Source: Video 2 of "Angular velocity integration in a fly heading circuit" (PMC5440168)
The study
The authors use two-photon calcium imaging, electrophysiology and modelling in head-fixed adult Drosophila walking on an air-supported ball, to study how two central complex neuron populations, E-PG and P-EN, relate to the fly's heading and turning.

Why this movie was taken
It is an example of imaging both populations simultaneously in the ellipsoid body, a donut-shaped neuropile. E-PG neurons express the red calcium indicator jRGECO1a (magenta); P-EN neurons express GCaMP6f (green). Both brighten when calcium rises. Flies in these experiments were 7-10 day old females walking in darkness; volumes (6 planes, 8 µm apart) were taken at 11.4 Hz. Top: fluorescence above background, with dashed white lines outlining the arborizations in the ellipsoid body. Bottom: camera view of the fly on the ball. Part 1 shows E-PG, with a white circle for heading read from the ball; part 2 shows P-EN, with a white bar at right for rotational velocity amplitude; part 3 shows both combined. Magenta and green lines are each population's vector average. Some frames print a time in seconds; whether it restarts with each part is not stated. No scale bar is visible in the frames checked.

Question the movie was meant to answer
Where around the ellipsoid body is each population active as the fly walks and turns, and how do the two positions compare?

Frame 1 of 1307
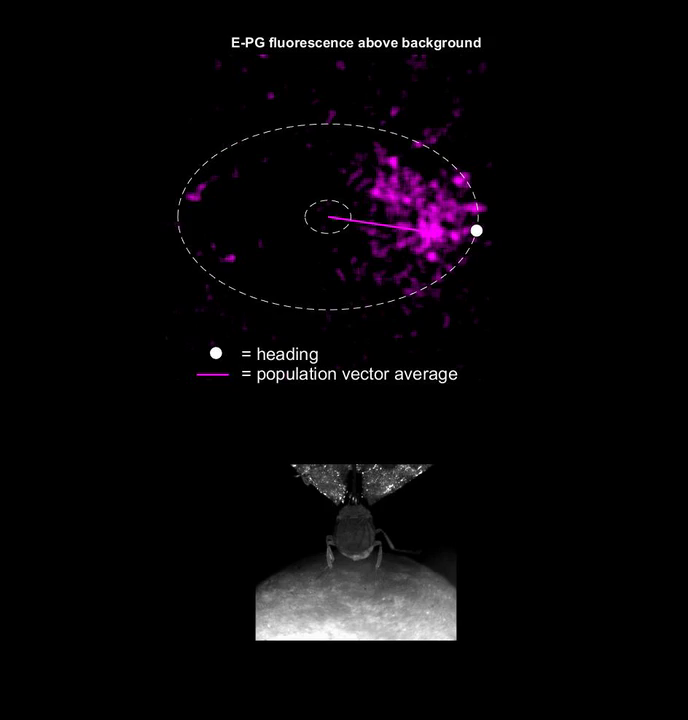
The ellipsoid body holds a ring-shaped map of heading, and here the E-PG neurons have concentrated their calcium activity in one sector of it. Other work shows that each E-PG neuron arborizes in one wedge of this ring and sends its output to the protocerebral bridge. P-EN neurons carry signals from the bridge back to the ring, shifted by about one sector, with the direction of shift depending on the side of the bridge. Mutual excitation and broad inhibition are thought to keep a single bump of activity alive, while turning signals in P-EN neurons push it around. In darkness the fly has no visual landmark, so the bump must be updated from self-motion. The experiment will ask where P-EN activity sits relative to the E-PG bump during turns.

For now only the E-PG population is shown. Its jRGECO1a signal fills one lateral side of the ring, while the opposite side is nearly silent, as expected for a single bump. The vector average points close to the ball-derived heading, though the offset between map and heading is arbitrary, so one match does not demonstrate tracking. The fly stands on the ball; one frame cannot tell whether it is turning.

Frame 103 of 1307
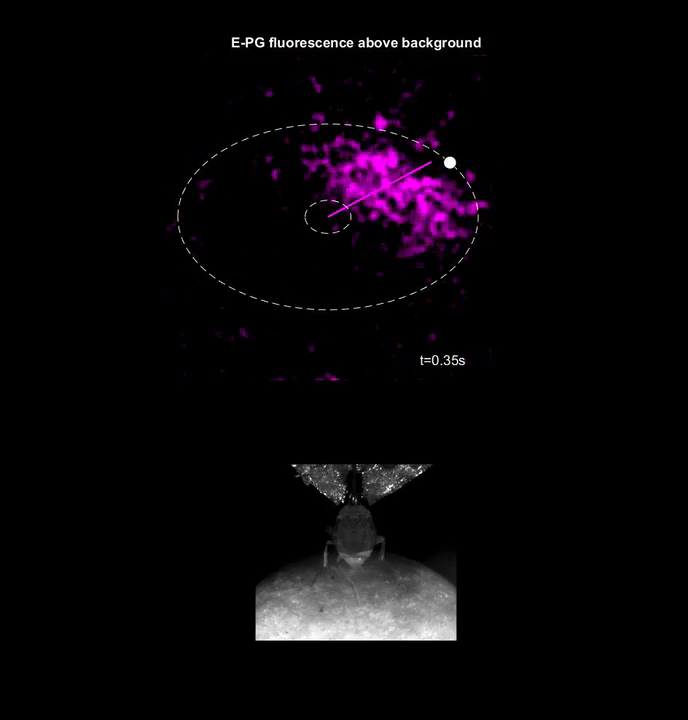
The E-PG bump has moved around the ring in step with the fly's turn, so the heading map is being updated without a visual landmark. Wedges on the leading flank have gained jRGECO1a signal and those on the trailing flank have dimmed, while much of the middle stays active. The activity therefore appears to slide through neighbouring wedges rather than jump. The population vector has rotated by nearly 40°, a little under two wedges, and the ball-derived heading the same way by about 45° read along the ellipse. This is better evidence of tracking than the earlier single match, though still only one turn.

The fly's legs have changed position, consistent with stepping. The opening view was held still until the clock started, so nearly all of this movement fits into the 0.35 s shown, a turn of roughly 100° per second that has almost stopped by the end. P-EN neurons on one side of the bridge are probably exciting the leading wedges while inhibition quiets the trailing ones, but neither is visible here. Slow indicator decay may keep the trailing wedges bright after their firing falls.

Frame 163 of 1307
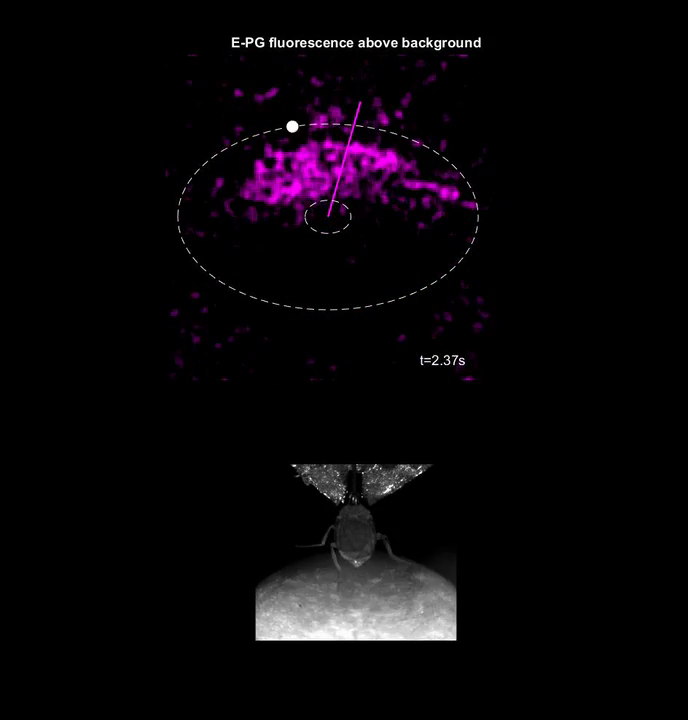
The heading map follows a turn reversal and then lags during a fast turn. Heading creeps on by about 20° to 1.1 s, then the fly turns back by about 40° by 1.8 s. The E-PG vector does the same on a smaller scale, advancing nearly 20° and retreating about 13°, so the circuit has already moved the bump both ways. Over the final 0.35 s, ball-derived heading swept forward by roughly 75°, whereas the E-PG vector followed by only about 35°, so their offset reversed from a small lead to a lag of about 30°.

The jRGECO1a signal has spread well into the leading wedges while a weaker tail persists behind, giving a broad bump that still leaves the opposite half of the ring quiet. Turn-driven P-EN input is probably recruiting leading wedges before inhibition and indicator decay clear the trailing ones. Slow indicator kinetics could cause much of this lag, so it need not be a circuit delay. The muted reverse swing of the bump would fit the same slow response.

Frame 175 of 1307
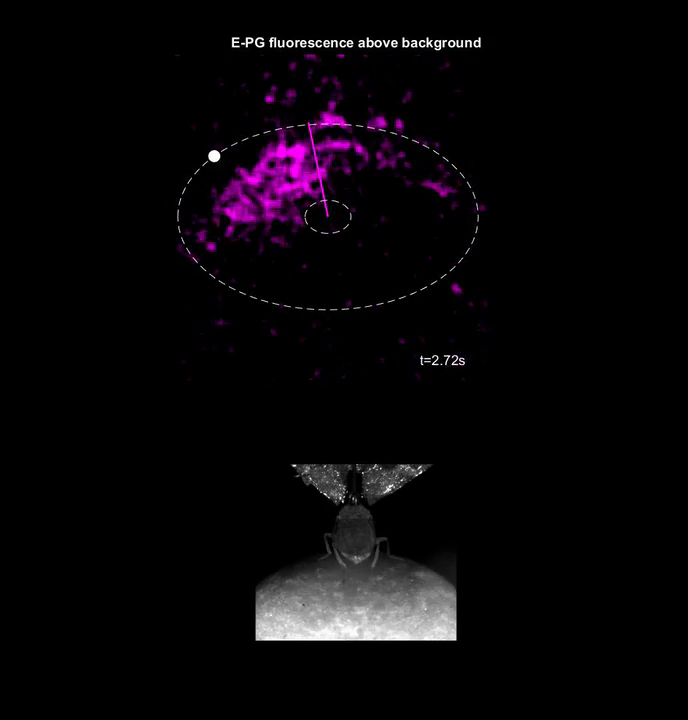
The E-PG bump keeps moving after the turn has almost ended, so the lag behind heading first grows and then begins to close. Ball-derived heading covers most of its roughly 40° advance in the first half of this 0.35 s, then slows, stops and perhaps slips back slightly. The E-PG vector rotates the same way more steadily, by nearly 30°, leaving it still behind.

The jRGECO1a signal extends farther into the leading wedges while the trailing flank fades to scattered remnants, so the bump has shifted and become more compact. Most of the bright signal now lies between the vector and the heading mark, which suggests that the residual trailing signal holds the vector back.

Catching up after the turn fits a slow process: indicator decay in wedges whose firing has already dropped, a real delay in the circuit, or both. P-EN drive is probably weakening as rotation stops, but P-EN activity is not shown here.

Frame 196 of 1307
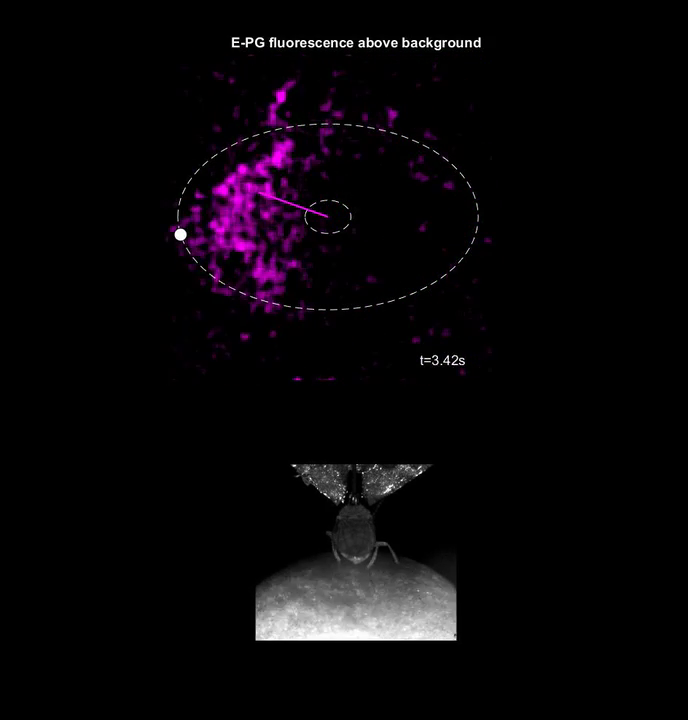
The fly turns again in the same direction, and the E-PG bump follows along the ring onto its lateral side, so what I called the end of the turn was only a pause. Ball-derived heading holds for about 0.2 s, advances for roughly 0.35 s, then stops. The E-PG vector creeps forward during the pause, speeds up with the turn, and rotates nearly 20° more after heading has stopped.

Wedges ahead of the old bump gain jRGECO1a signal while the trailing wedges fall almost silent, so activity is handed on rather than simply spreading. The opposite half of the ring stays quiet, consistent with a single bump kept by broad inhibition.

This second catch-up supports a slow step after turning, but still cannot separate indicator decay from circuit delay. A lag remains; its size is uncertain because the ring is drawn as an ellipse. P-EN drive probably moved the bump, but is not shown.

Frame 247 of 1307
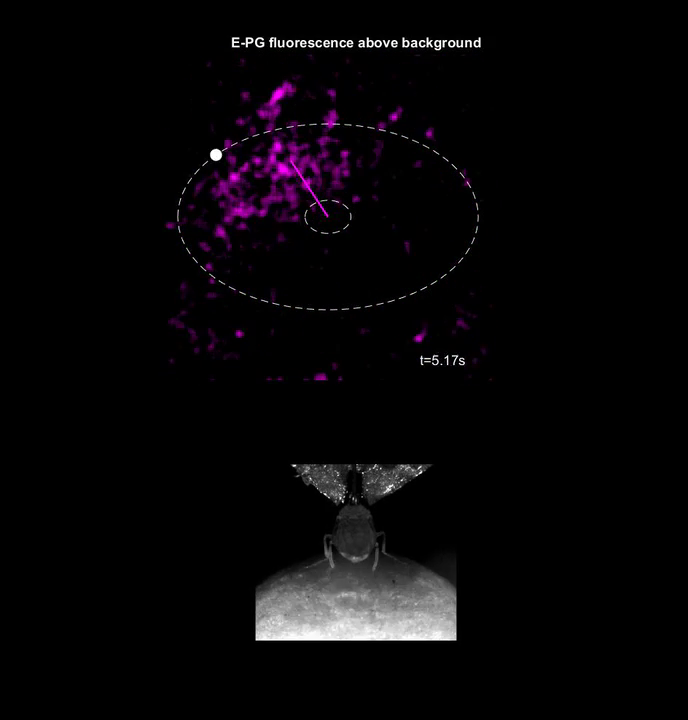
The fly reverses its turn, and the E-PG heading bump reverses with it, so the circuit can move the bump either way around the ring. Heading swings back for about 0.6 s, nearly holds for 0.8 s, then advances again in the last 0.35 s. The E-PG vector shows the same three phases, ending with a roughly 20° step alongside the heading. jRGECO1a signal fades in the wedges now trailing and becomes relatively stronger toward the new leading flank, a partial return along the path it took earlier.

The E-PG vector still sits on the same side of the heading mark, and so now leads it. A pure lag should have shrunk or changed sign after the reversal, so part of what I called a remaining lag was probably a standing offset between map and ball-derived heading. The earlier catch-up after turns still suggests some delay. P-EN neurons from the opposite side of the bridge are probably pushing the bump back, but they are not shown.

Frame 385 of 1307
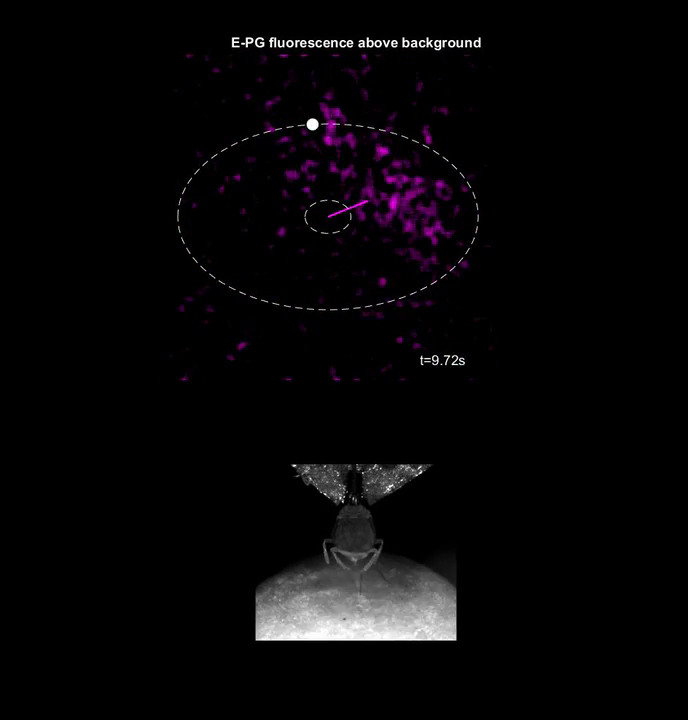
The E-PG heading map drifts away from the ball-derived heading, then weakens and recovers. Heading stays within about 20° of its starting direction until 9 s, yet by 6.5 s the E-PG vector has slid about 60° past where it was, although the fly is hardly turning. When heading then advances about 25-30°, E-PG moves the same way by a similar amount, so the displaced map still responds to turning before it slides back again. As it drifts, jRGECO1a signal splits into patchy clusters along the ring, then almost disappears around 8-9 s, when the short vector says little about position.

In the last 0.7 s the fly turns, heading sweeps about 40°, and a broad bump brightens on the opposite lateral side. The displacement is therefore real, not just noise in a weak signal. The gap between vector and heading has grown from roughly 15-30°, depending on how the ellipse is read, to about 75°. Most of it opened before the signal disappeared, so the standing offset I proposed is not fixed.

Without a landmark, nothing corrects accumulated errors in self-motion integration, and recurrent excitation was probably too weak to anchor the fading bump. The legs keep moving while the bump is nearly gone, so stepping alone did not sustain it; the turn may have helped revive it.

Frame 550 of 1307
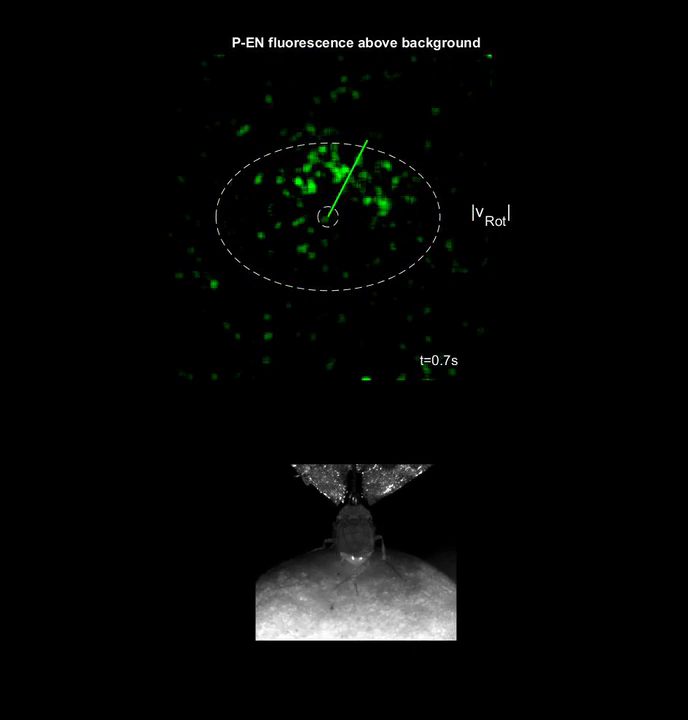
P-EN neurons, now shown in place of E-PG, also concentrate their calcium in one broad sector of the ring and move it while the fly turns, as expected if they belong to the same heading circuit. At the start of this part, with moderate rotation, GCaMP6f signal is scattered over much of the ring and the vector points laterally. During the first 0.35 s, while rotation stays high and then stops, the vector sweeps about 50°. By 0.7 s it has added only a few degrees more, and the signal has gathered into patches with a longer vector. The bump therefore moved with the turn and stayed put afterwards. The vector lies between two clusters, possibly inputs from the two bridge sides, but the signal is too patchy to be sure.

The bar gives speed, not direction, and E-PG is hidden, so P-EN cannot yet be called leading or trailing. The clock has restarted and the fly repeats its movements of the first part, indicating a replay of the same walk; this is the opening turn that E-PG followed.

Before the switch, the revived E-PG bump moved on about 15°, came back about 30° as heading also reversed, and faded again, so the recovery I described was brief.

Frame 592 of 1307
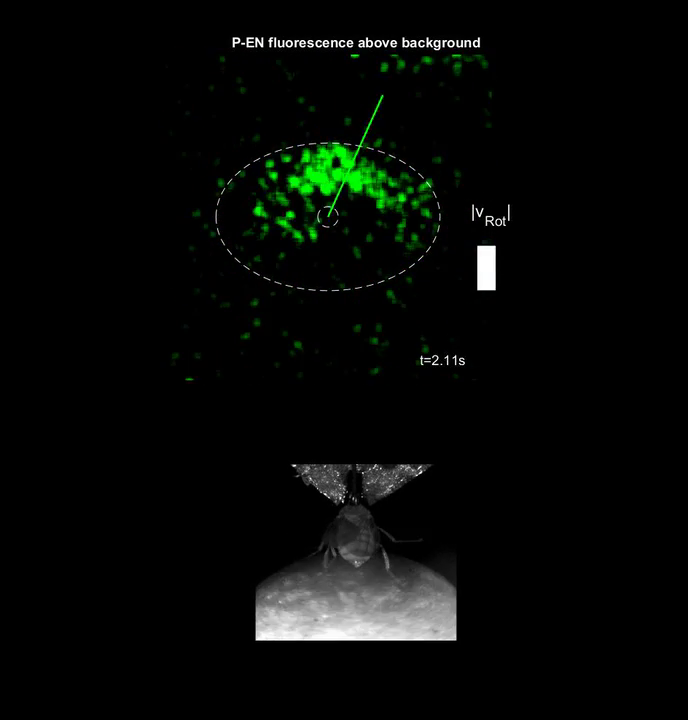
P-EN neurons become strongly active as the fly enters a turn, as expected for cells that carry rotational drive into the heading ring. The bump first swings the other way: after a brief, fast rotation at 1.23 s, faint GCaMP6f signal shifts to the lateral wedges by 1.67 s, the vector moves about 55° and then lengthens. In the same walk in part 1, the fly was turning back by about 40° at this time. By 1.93 s rotation is rising again and the signal is building. At 2.11 s a much stronger arc fills the sector beside it and extends toward both flanks, with the opposite half of the ring quiet; the vector lengthens further and returns nearly to its starting direction.

Rotation speed does not set the strength of this signal instant by instant: the even faster rotation at 1.23 s moved the bump but produced no comparable rise. Indicator delay, turn duration, turn direction or weak input from the E-PG bump could explain that.

This is the fast turn during which E-PG lagged behind heading, but whether P-EN leads or trails E-PG still cannot be judged.

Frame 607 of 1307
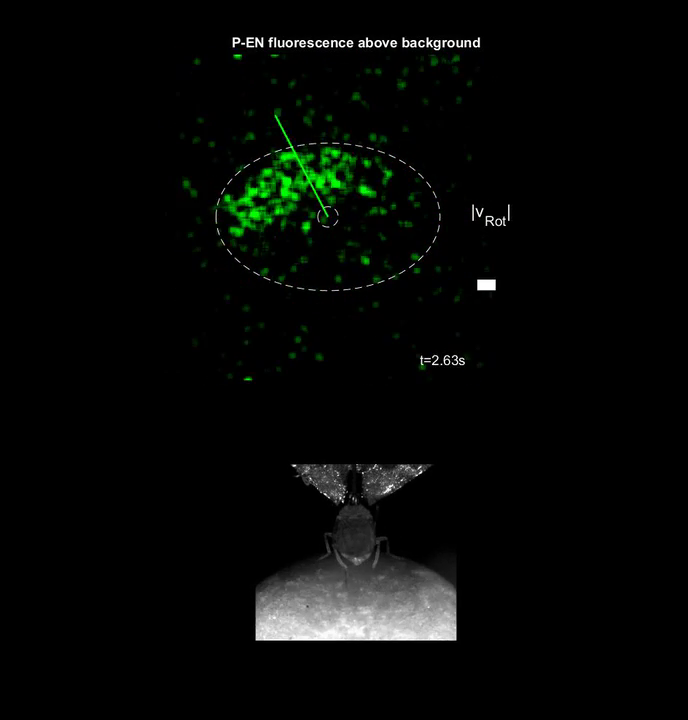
The P-EN bump travels around the ring while the fly turns, so these neurons carry a moving position signal as well as turn strength. Over 0.5 s the P-EN vector sweeps about 50° in one direction, fairly steadily. GCaMP6f signal fades first on the trailing flank and builds in lateral wedges on the leading flank, while the brightest sector between them stays active until about 2.46 s. Activity is therefore passed through neighbouring wedges, as it was for E-PG.

When rotation drops sharply by 2.63 s, that bright sector dims and the leading wedges become about as strong, leaving a weaker, broader arc. Falling turn drive probably lowers P-EN firing, with some signal lingering as calcium clears. The bump's position probably comes from E-PG input through the bridge, with turning setting its gain.

The slowing around 2.5 s matches the E-PG part, which strengthens the case for a replayed walk. Whether P-EN leads needs both populations together.

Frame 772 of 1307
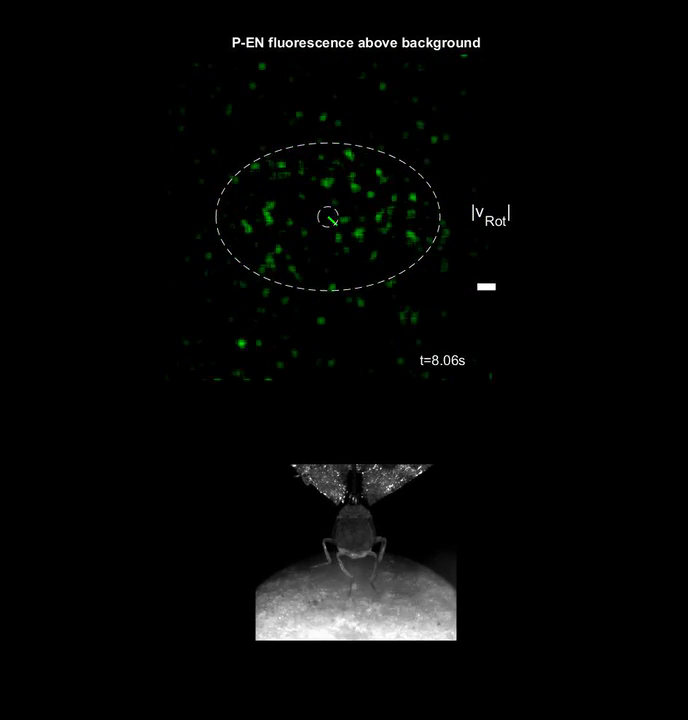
The P-EN bump first travels farther with the turn, then turns back and fades, so these neurons can also shift their activity either way around the ring. By 3.51 s the vector has swung roughly 65° more, and GCaMP6f fills the lateral wedges while the other side is nearly silent. By 5.26 s the vector has moved back about 75° in two steps, the second with a brief turn near 5.1 s, while the signal thins, so the end of that return is less certain. Its timing matches the E-PG reversal, supporting a replayed walk.

Rotation at 6.31 s is moderate and brief, yet P-EN signal is scattered. A similar turn at about 6.7-6.9 s is followed by two bright clusters that are still there at 7.18 s, when rotation is almost zero. Calcium may be building up with a delay and outlasting the turn; the paired clusters may be inputs from the two bridge sides.

By 8.06 s the bump has collapsed and the tiny vector gives no reliable position. E-PG activity nearly vanished at about this clock time, so the P-EN bump may depend on E-PG input, or a shared loss of drive could silence both. The legs are still moving, so the fly has not simply stopped.

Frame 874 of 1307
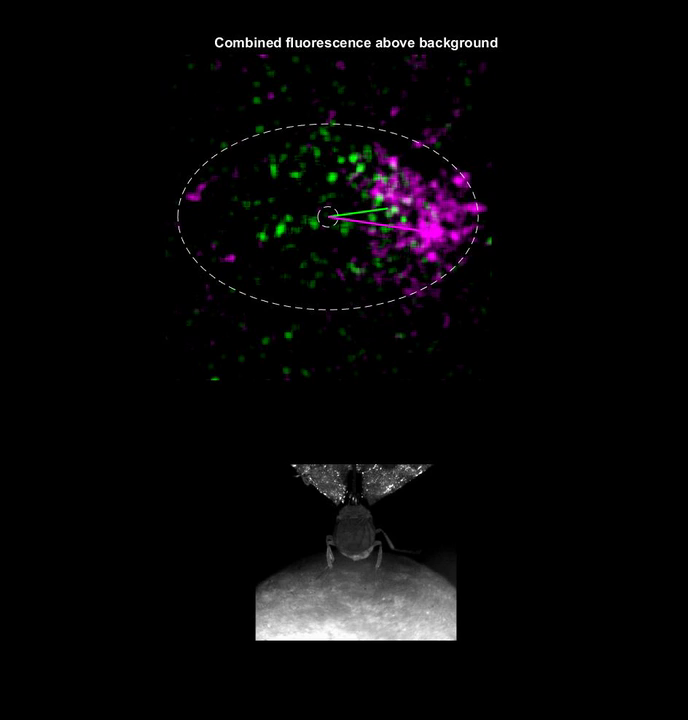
P-EN activity revives briefly around a turn and then collapses again, so the ring can regain a bump without holding it. After faint, scattered signal at 8.67 s, the fly rotates at moderate speed from about 9.1 to 9.7 s. By 9.81 s rotation has dropped, yet GCaMP6f fills one lateral arc; it fades to a small cluster during another moderate rotation at 10.1 s and is gone by 10.4 s, when the fly is turning only slowly. In the same walk in part 1, heading reverses at about 10.1 s, so the arc is lost as the turn changes direction. A delayed, outlasting calcium response fits the rise, but turning alone evidently does not sustain P-EN activity. The revival falls near the brief E-PG recovery, which favours shared excitation or E-PG input, without showing which population restarts first.

With both populations now shown, E-PG and P-EN vectors point to nearly the same lateral sector, about 15° apart as drawn, less than one wedge. E-PG forms a strong bump, while P-EN is weaker and scattered across more of the ring, so its vector is less reliable. Heading, rotation and clock are absent, so this single offset cannot show which population leads.

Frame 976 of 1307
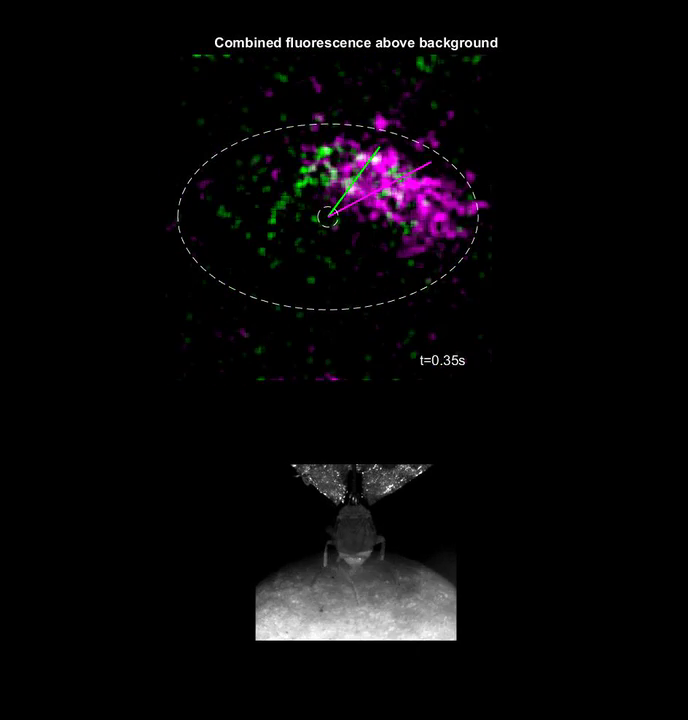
P-EN activity now runs ahead of the E-PG bump as both travel the same way around the ring, as expected if P-EN neurons pull the heading bump forward. By 0.35 s the E-PG vector has rotated about 35° and the P-EN vector about 45°, so P-EN's lead has widened from roughly 15° to 25°, a little over one 22.5° wedge. The E-PG bump has extended into leading wedges while trailing jRGECO1a signal thins. GCaMP6f has gathered from scattered patches onto the leading flank, overlapping the front of the bump and reaching beyond it, and its longer vector is more trustworthy than before.

The E-PG shift matches the opening turn of part 1 at the same clock time, as expected for a replayed walk. P-EN neurons from one side of the bridge are probably dominating. Their projections are known to be shifted by about 45° from the E-PG bump [PMC9477501], so a lead of about half that may mean that both sides still contribute to the average. Slow jRGECO1a decay could exaggerate the lead; a turn the other way, with the offset reversing, would be a stronger test.

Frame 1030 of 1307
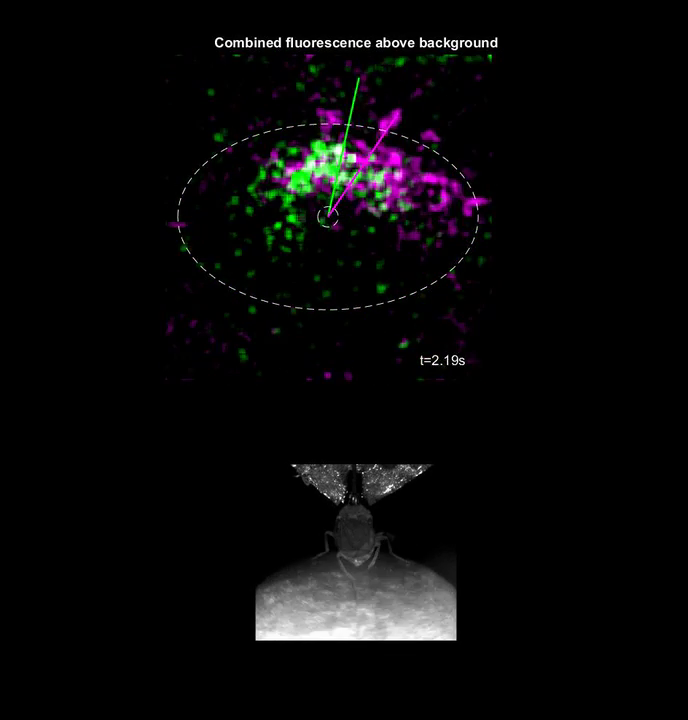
P-EN activity changes sides around the E-PG bump as the bump reverses, as expected if P-EN neurons from opposite sides of the bridge take turns pulling it. Until about 1 s the E-PG vector continues its earlier shift, with P-EN roughly 25° ahead. The fly then turns back by about 40° in the same walk as shown in part 1. By 1.58-1.84 s E-PG has slipped back by 10-15°, and the P-EN vector lies about 15-35° on the other flank, with a small GCaMP6f cluster there by 1.84 s. At 2.19 s E-PG has moved forward again by about 20°; P-EN has switched back and brightened strongly, filling the front of the bump and the silent wedges beyond it.

This switching argues against a fixed misalignment between the two maps. Slow jRGECO1a decay could still exaggerate the lead in either direction. P-EN signal was fainter overall during the reversal than in the fast turn, but its vector was about as long as in the opening turn, so the switch is not just noise in a weak signal.

